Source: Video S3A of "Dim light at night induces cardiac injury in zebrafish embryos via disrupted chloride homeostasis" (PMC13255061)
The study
The authors keep zebrafish embryos from 6 hours post-fertilization under either a standard 14 h light/10 h dark cycle or a cycle with 6 h of 2.25 lux light each night, for 72 h, and examine heart and circulation. They also test bumetanide, a loop diuretic acting on a chloride cotransporter (5 nM, 24 h).

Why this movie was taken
It is the untreated control in a set of three (control, dim light at night, dim light plus bumetanide). The line is Tg(gata1:DsRed), in which erythrocytes carry red fluorescent protein. By the paper's method, live unanaesthetised fish are held in 1% low-melting agarose and filmed by fluorescence microscopy for at least 5 s. One panel, red channel only, head at left. Frame interval, exact age and scale are not given.

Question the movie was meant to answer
How do labelled erythrocytes move and distribute through the heart region and vessels of a control fish?

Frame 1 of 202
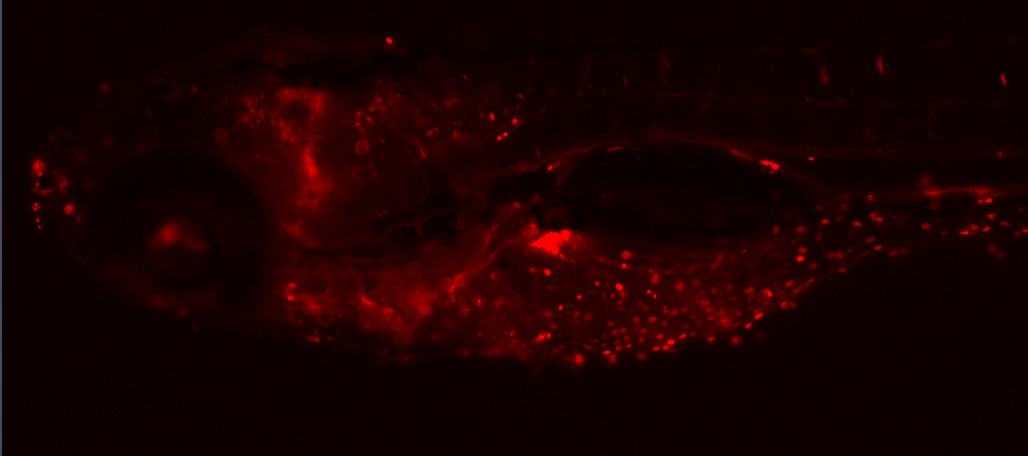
This is the closed circulation of a living zebrafish larva, read through its erythrocytes, in which the gata1 promoter drives DsRed. Normally, the atrium receives venous blood and fills the ventricle, which ejects it through the outflow tract to the gill arches, head and dorsal aorta. Intersegmental vessels and the cardinal veins then complete the loop. DsRed shows where red cells are, not plasma or heart muscle, so wall motion must be inferred. This control should supply the baseline for asking whether night light alters pumping or makes blood pool, and whether bumetanide changes that.

The larva seems to have a connected, blood-filled circulation. Signal is diffuse in the heart region, ventral and behind the eye, where crowded or fast cells probably blur together. Red cells also appear as short streaks along trunk intersegmental vessels and as lines along the axial vessels. The dark oval under the trunk is probably an inflated swim bladder, suggesting a larva past hatching.

The bright patch beneath its front end could be pooled blood or a gut or liver signal. The many discrete spots over the belly and snout could be erythrocytes or fixed, fluorescent skin cells. One frame cannot show flow or heartbeat; movement will separate these possibilities.

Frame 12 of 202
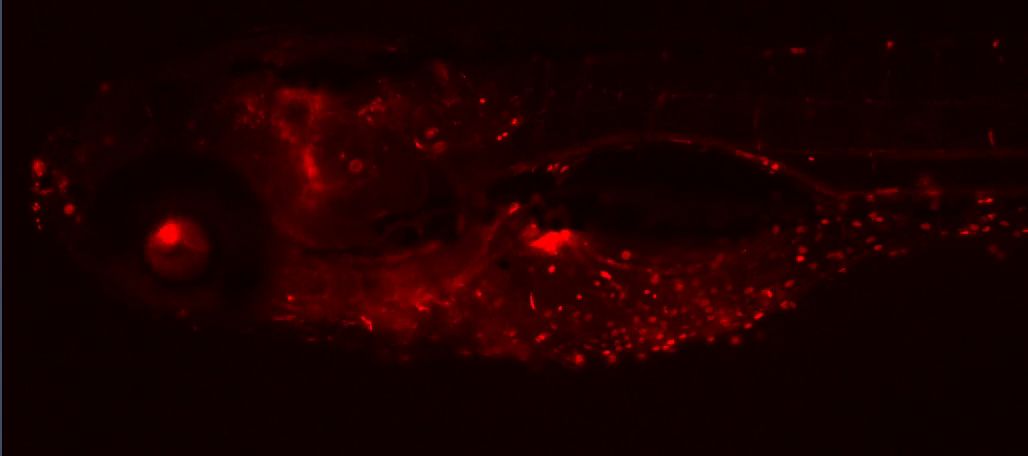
The heart is driving red cells round an open loop in this control larva. Signal in the heart region, ventral and behind the eye, gathers into a compact rounded patch and then spreads again, as a filling and emptying chamber would, though atrium and ventricle cannot be separated. In the trunk, upright streaks in intersegmental vessels give way to cells along the dorsal edge, probably in the vessel linking their tops. One there creeps headward, then speeds up and stretches into a streak, while a neighbour barely moves, so flow in these narrow vessels is uneven. Some neighbouring frames look identical, so pauses may be repeated images.

Most belly and snout spots stay put, favouring fixed skin cells over circulating erythrocytes; only a few streaks pass among them. The patch under the swim bladder also persists, making gut or liver signal, or static blood, likelier than through-flow. Signal seen through the lens brightens abruptly, perhaps from hyaloid vessels filling behind it, or from a slight eye movement.

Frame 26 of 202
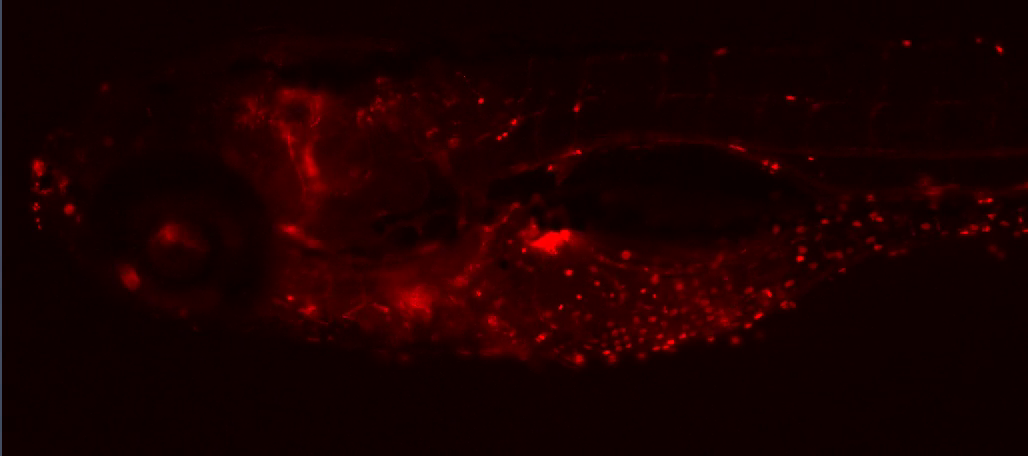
The heart fills and empties once more here, and the veins refill it. A curved channel running forward and ventrally from beside the swim bladder, probably a common cardinal vein, becomes densely lined with red cells while a broad, grainy patch fills ventrally and headward of its mouth (frames 18–20). The patch then fades, the vein thins and signal gathers compactly nearer the mouth (25–26). The ventral patch is probably the ventricle, filled while cells queue behind a contracting atrium, and the compact one the atrium taking those cells in, though chamber walls are unseen.

Flow elsewhere depends on the local vessel. Behind the eye, one and then two erythrocytes, ring-shaped because they are out of focus, drift ventrally and are then swept out of view. Along the dorsal trunk vessel, one cell creeps headward while a neighbour edges tailward, so pressure differences between adjoining intersegmental vessels probably set its direction.

Signal through the lens fades progressively while the eye outline stays in place, favouring red cells clearing from hyaloid vessels over eye rotation. A blurred clump then travels ventrally along the eye's front rim, perhaps in a superficial ocular vessel.

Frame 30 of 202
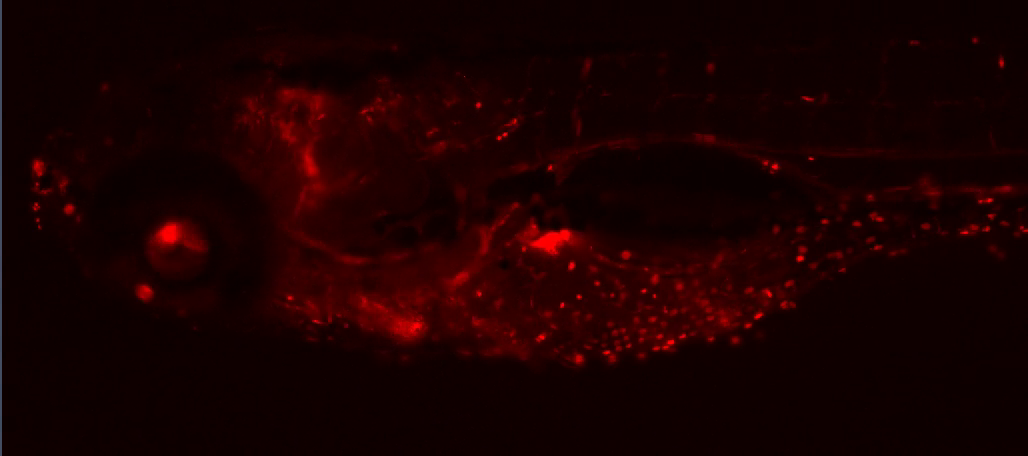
Venous blood returns to the heart from both head and trunk during this interval. Behind the eye, short erythrocyte streaks move tailward and lengthen into a continuous curved line passing beneath the ear, which fits a head vein draining toward the common cardinal vein; that channel beside the swim bladder also fills more densely. A cell group above the swim bladder moves headward, as expected in a posterior cardinal vein.

The heart-region signal meanwhile spreads and its brightest part shifts ventrally. This probably reflects blood passing from atrium to the more ventral ventricle, but chamber boundaries remain invisible.

In the trunk, two cells near the dorsal edge move ventrally, suggesting that their intersegmental vessels drain into the vein. The lens-region signal brightens again while the eye stays put, supporting recurrent hyaloid filling, and the clump at the eye's front rim continues ventrally and tailward. The belly spots remain fixed.

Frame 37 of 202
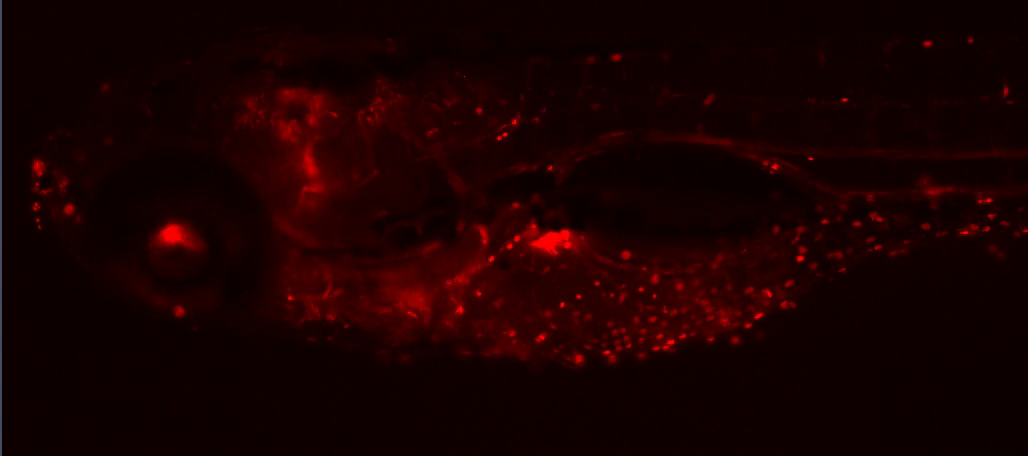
The heart appears to finish one ejection and begin refilling. The ventral patch loses its bright core while fine curved streaks appear just ahead of it, probably in gill-arch or other ventral head vessels; a rounder signal then gathers more dorsally, as a filling atrium would, though the chamber assignment remains inferred.

Venous return becomes less crowded. The erythrocyte train beneath the ear slips tailward and thins, while a short group descends behind the ear to meet the common cardinal vein. That vein changes from a blurred line to a row of distinct cells, probably because they slow, thin out or both.

Trunk cells complete local loops. One climbs an intersegmental vessel, suggesting arterial supply, and turns tailward dorsally; the two descending cells continue ventrally, strengthening the venous reading. Another moves tailward along the trunk midline, perhaps in a parachordal vessel. Two more dorsal cells creep toward each other, consistent with a drain between them. The eye-rim clump keeps moving tailward and shrinks, as circulating cells might when dispersing or leaving focus.

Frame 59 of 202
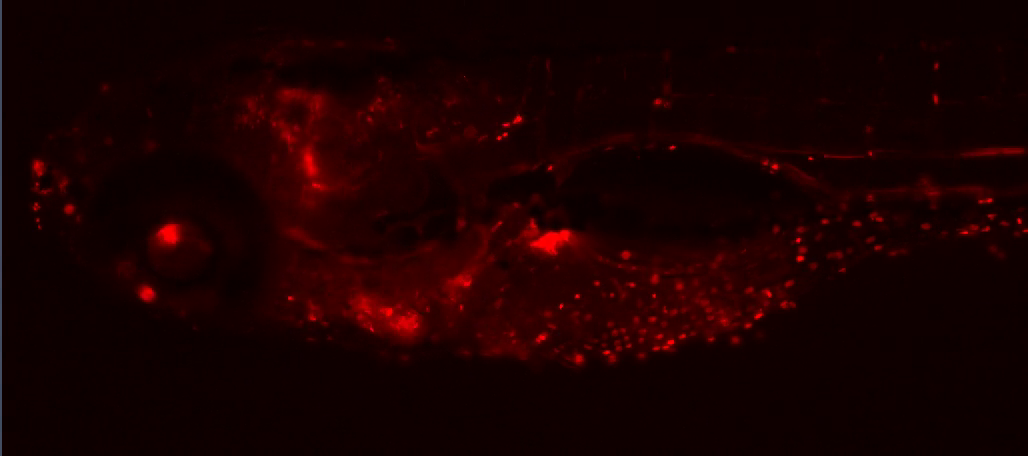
The heart fills and empties repeatedly here, with the same inlet-to-ventral sequence each time. Red cells crowd the common cardinal vein, joined by a head branch, then gather in a compact patch at its lower end, after which signal spreads into a more ventral, headward patch. That patch becomes bright and grainy near frames 39, 49 and 59, so the beat is regular at about ten frames per cycle, which cannot be turned into a rate per minute without the frame interval. This supports alternating atrial and ventricular filling. While the ventral patch is full, a dense plug of cells sits at the vein's mouth, probably waiting while the atrium contracts.

The trunk confirms the suspected drain: the two converging dorsal cells enter one intersegmental vessel and descend in file. Another dorsal cell, moving tailward, also turns down a vessel, while the midline cell turns ventrally toward the axial vessels.

The eye-rim clump disperses and a new one appears farther forward, suggesting cells pass there in batches. The patch under the swim bladder persists unchanged.

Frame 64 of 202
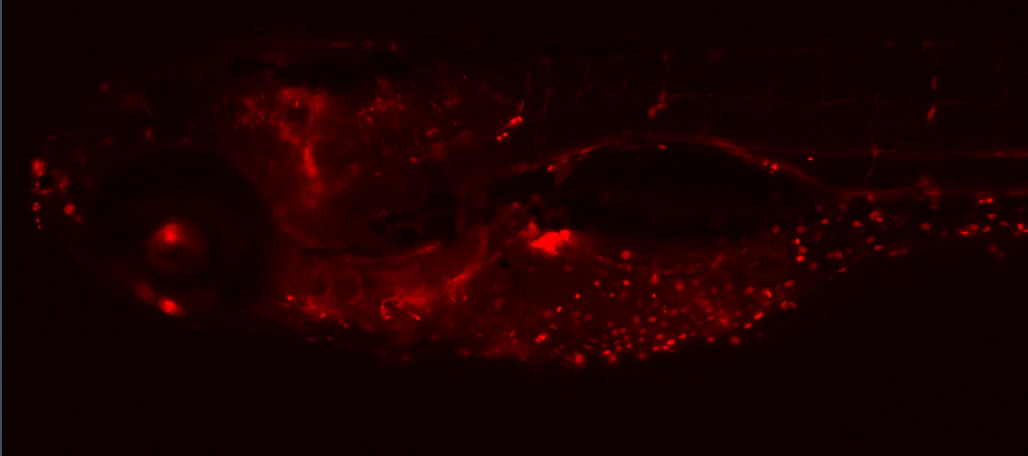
The ventricle ejects during this interval and its pulse seems to reach the trunk. The dense, grainy ventral patch holds through near-identical frames, then collapses abruptly. Faint hooped streaks next appear ahead of it, probably in the gill-arch arteries, while thin bent threads mark its former site. These may be cells leaving by the outflow tract or left among the ventricle's inner folds. Diffuse signal now gathers more dorsally, near the mouth of the common cardinal vein, fitting atrial refilling; that vein carries a longer continuous column as the ventral patch empties.

At the same time, separate cells and short streaks in the upper axial vessel give way to an even, faint line. Faster cells smear during exposure, so this is probably the dorsal aorta accelerating with the ejection.

Intersegmental drainage continues: the file of two cells descends further, and a faint streak now bridges the two axial vessels where the midline cell was heading, supporting a venous connection. The new eye-rim clump moves ventrally and tailward, repeating its predecessor's route.

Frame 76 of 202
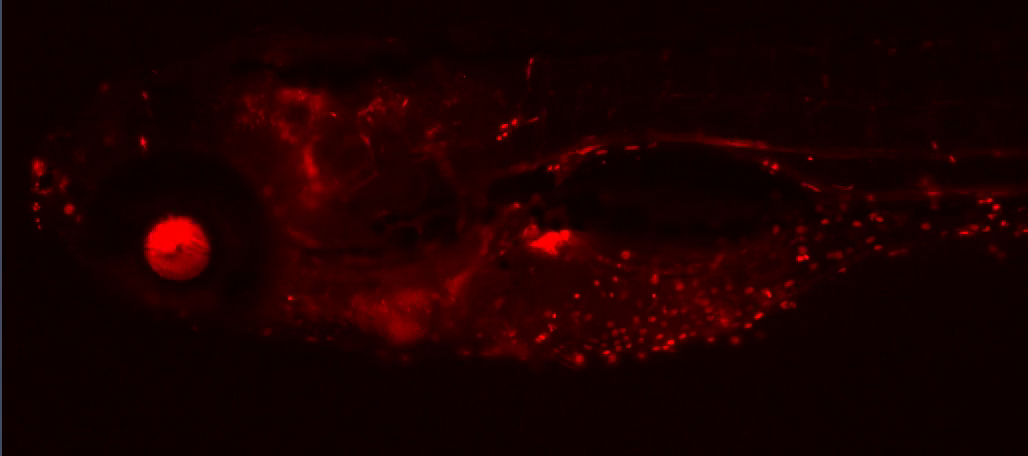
The heart completes another fill-and-eject sequence here. Red cells gather compactly at the inlet, then the common cardinal vein carries a dense column while a grainy patch grows more ventrally, fitting blood moving from atrium to ventricle. The ventral patch next empties as fine branched streaks light up between heart and eye, probably cells pushed into the gill-arch arteries, and then it refills broadly. In the upper axial vessel behind the swim bladder, red cells move tailward, as expected in the dorsal aorta, and leave streaks about twice as long while the ventral patch empties (frames 72–75) as while it was full (69–70), so ejection seems to speed aortic flow. Short dashes along the top of the swim bladder instead slide slowly headward, probably in a venous vessel on its surface.

Intersegmental vessels carry flow both ways. The leader of the file of two cells passes the aorta toward the lower vessel; the former midline cell, farther headward, enters that vessel and turns headward, fitting a posterior cardinal vein. Just behind the head a beaded row climbs a vessel, probably arterial, and its front reaches the top.

The lens region first shows a growing streak, then abruptly fills completely. The lens probably magnifies a few cells passing close behind it, so its brightness cannot measure hyaloid filling as earlier notes implied. The eye-rim batch clears.

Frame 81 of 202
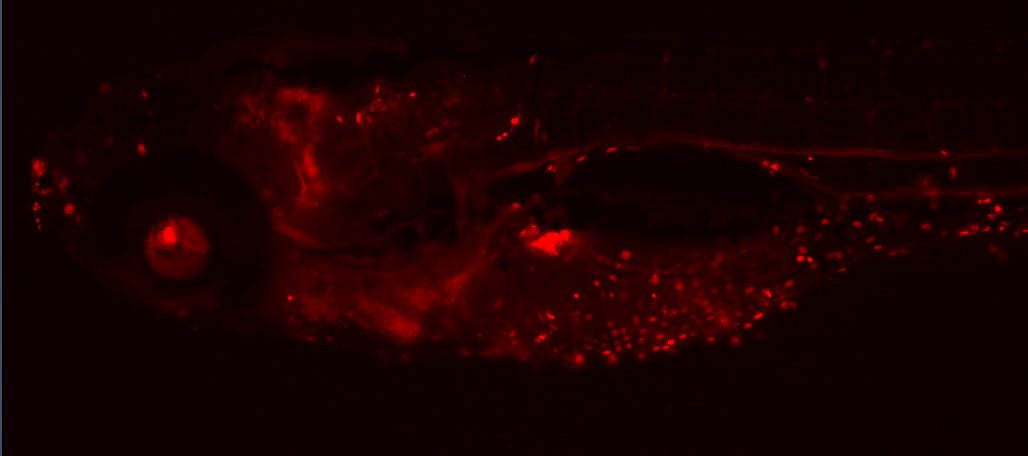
The ventricle fills and then probably starts to eject. The broad ventral patch first tightens into a bright, obliquely striped one, as if red cells were streaming in or lying between the ventricle's inner folds. It then dims at its core while diffuse signal spreads toward the eye, fitting entry into the outflow tract and gill-arch arteries. The common cardinal vein stays filled, but its sharp column blurs.

The trunk aorta receives a dense batch of red cells, which form an even, bright line extending tailward from the swim bladder. The dashes along the swim bladder keep sliding slowly headward below that line, so they are probably venous rather than part of the aortic stream. A thin, bent streak appears behind the eye where a head vessel had shown only diffuse signal. In the trunk, two cells near the axial vessels edge ventrally, continuing intersegmental drainage.

The lens signal shrinks to a spot with a tail, then becomes a dim disc around a spot, supporting magnification of a few passing cells. Belly spots and the patch under the swim bladder stay fixed.

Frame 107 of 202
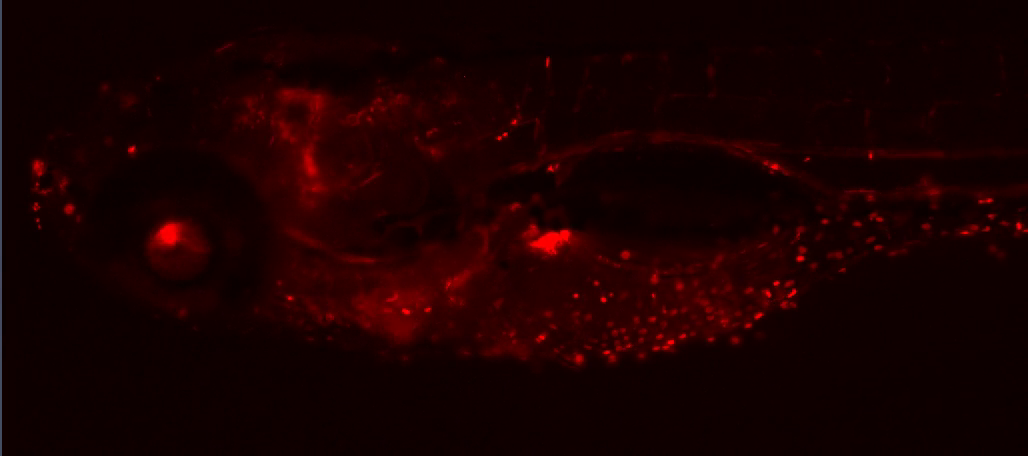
The heart empties, then fills and empties twice more, and is filling again by the last frame, keeping about ten frames per cycle. The striped ventral patch dims as the common cardinal vein sharpens into a packed column. Short streaks then scatter through the ventral head, probably cells in gill-arch vessels. The patch fills near frames 88 and 99 while cells bunch at the vein's mouth, repeating the earlier sign of a full ventricle, and disperses each time. At 107 a broad haze with a few distinct cells is brightening again.

Beyond the heart, the bright aortic line clears by about frame 93 and stays faint through a further ventricular filling before streaks return near 105, so the number of red cells entering the aorta varies between beats. The lower axial vessel meanwhile grows more continuous. Its cells, and those in the arch that joins it over the swim bladder, move headward, identifying it as the posterior cardinal vein.

Just behind the head, one cell climbs an intersegmental vessel and crosses its top while others descend the next vessel tailward, so an artery seems to lie beside a vein. A clump crosses behind the eye and disappears; later, the curved vessel beneath it lengthens into a continuous streak, probably renewed head drainage.

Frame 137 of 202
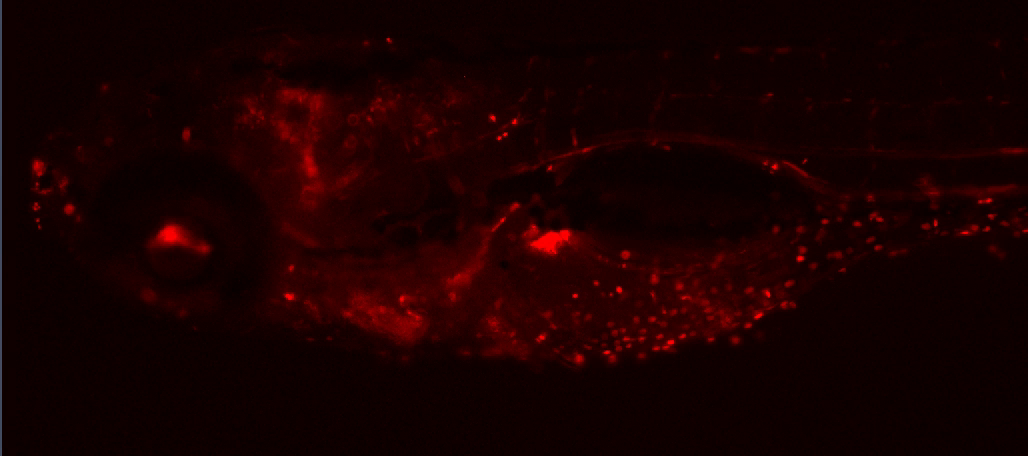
The heart ejects and refills before the record stalls. The ventral patch peaks and fades first (frames 108–110). Red cells then form a continuous curve down the common cardinal vein and gather near the inlet, while short streaks scatter through the ventral head, fitting atrial refilling just after ejection. Cells next plug the vein's mouth as a grainy ventral patch appears, the same pairing seen earlier. One image of this state is repeated from frames 117 to 136, about two cycles long, so it is not a cardiac pause. At 137 the vein carries a long column and the ventral patch is brighter and striped, but cells elsewhere have jumped, so some time, perhaps with beats, was probably lost.

Head drainage beneath the ear falls from a continuous streak to a faint trace, so venous supply from head and trunk need not peak together. In the trunk, dashes now run along the dorsal vessel, and a sharp streak behind the swim bladder marks flow in the posterior cardinal vein.

Just behind the head, a cell descends the tailward vessel of the intersegmental pair, again suggesting a venous drain beside the artery.

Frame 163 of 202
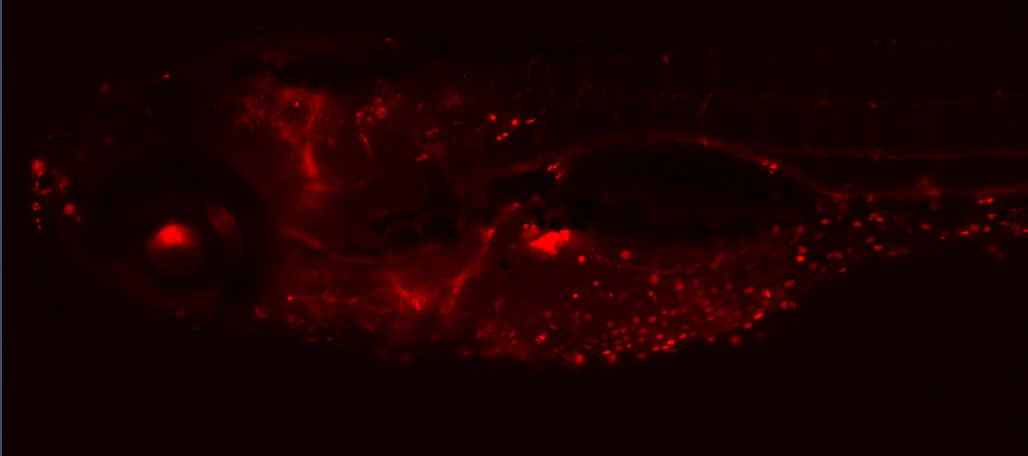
The heart repeats its fill-and-eject sequence. Red cells twice gather compactly near the inlet, each time followed by a broad, grainy ventral patch, before gathering again as a branching bright signal while fine curved streaks line the ventral head. The ventral fillings, near frames 137, 147 and 157, keep the ten-frame rhythm. That fits atrial refilling after ejection into the gill arches, with no sign of persistent pooling in the heart.

The eye's drainage becomes traceable. One erythrocyte or small clump follows the eye's dorsal rim, descends behind it, blurs as it leaves focus and meets the head vein running beneath the ear. Another blurred body crosses from above the lens toward its tailward side, perhaps in a nearer, superficial vessel.

Trunk flow carries the heartbeat into its smallest vessels. A dorsal cell moves tailward in steps, advancing three to four times as far between images while the ventral patch is empty as while it is full, so its stalls are probably the low-flow part of each beat. Farther tailward, two cells descend an intersegmental vessel in file, and the leader reaches the arch over the swim bladder. A midline cell moves tailward, supporting a perfused parachordal-type vessel. Axial streaks near the swim bladder weaken by the end, consistent with slower flow or fewer cells in focus.

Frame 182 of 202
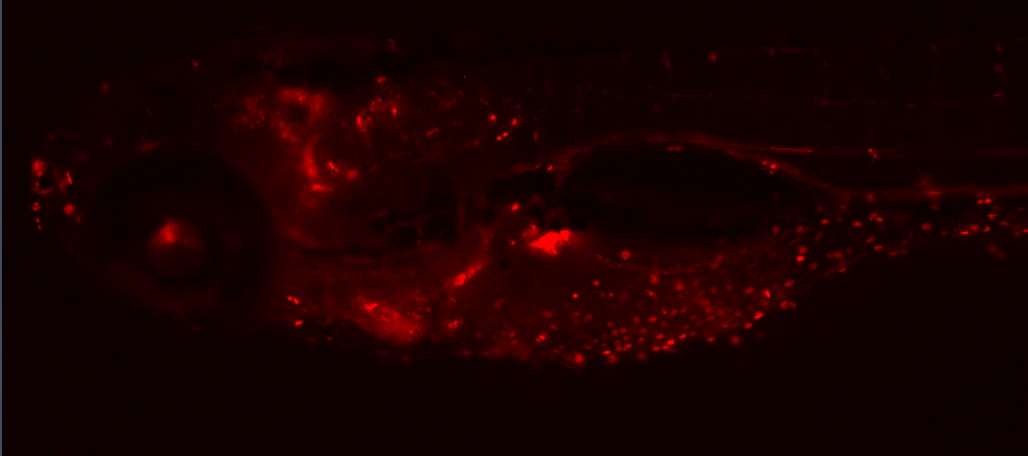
The heart passes blood from its inlet into the probable ventricle three times here. Red cells gather near the mouth of the common cardinal vein, and each time a broader, grainy ventral patch follows, near frames 165, 176 and 183. Between the first two ventral fillings, the patch fades, the vein carries a long column and hooped streaks line the ventral head, fitting ejection into the gill arches during atrial refilling. The last filling again leaves a plug of cells at the vein's mouth. The spacing stays near ten frames, with small differences that probably come from uneven frame capture.

Small vessels run on slower local flow. Above the ear, two cells or clumps drift ventrally and headward and converge on the bright channel behind the eye, probably hindbrain drainage joining the head vein. One cell creeps tailward over the head. Beneath the jaw, a stationary spot gains a neighbour and the group then shifts, suggesting at least one erythrocyte had paused in a narrow vessel. A sharp streak behind the swim bladder at the end probably marks a fast cell in the dorsal aorta.

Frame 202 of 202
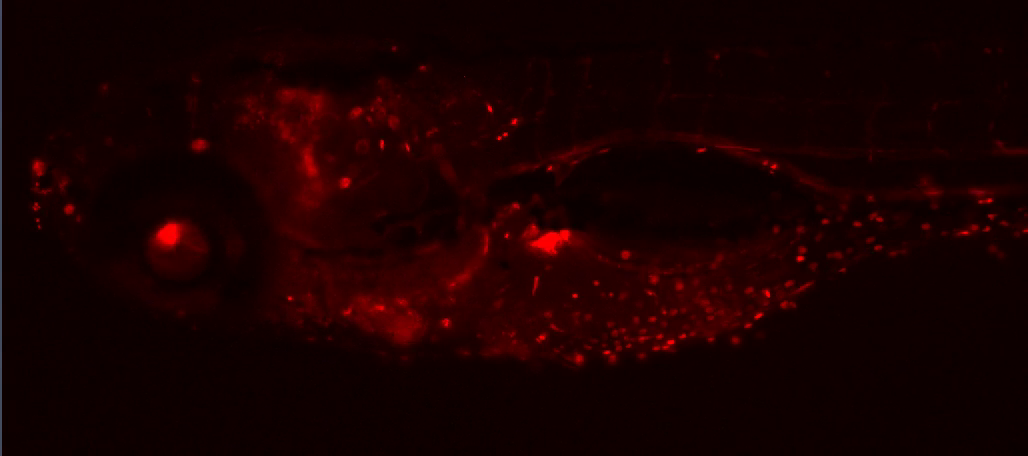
The heart repeats its loading and ejection sequence through the end of the record. The grainy ventral patch gives way to a compact, branching gathering at the inlet as fine curved streaks line the ventral head. It refills broadly, fades again while the common cardinal vein keeps its column, and is grainy once more in the last frame. Filling thus keeps alternating with emptying, without visible lasting pooling.

Peripheral flow stays slower and local. A trunk cell descends an intersegmental vessel from the dorsal edge all the way to the axial vessels arching over the swim bladder (frames 184–200), supporting venous drainage. A clump moves tailward along the eye's dorsal rim, repeating the earlier drainage route. The group beneath the jaw disperses, leaving one spot, so its other cells had only paused. On the belly, a thin streak appears among the fixed spots and shifts dorsally, probably an erythrocyte in a gut or liver vessel.

This fish offers a qualitative baseline of continuous, uneven perfusion, with a beat of about ten frames per cycle but no rate per minute or output.

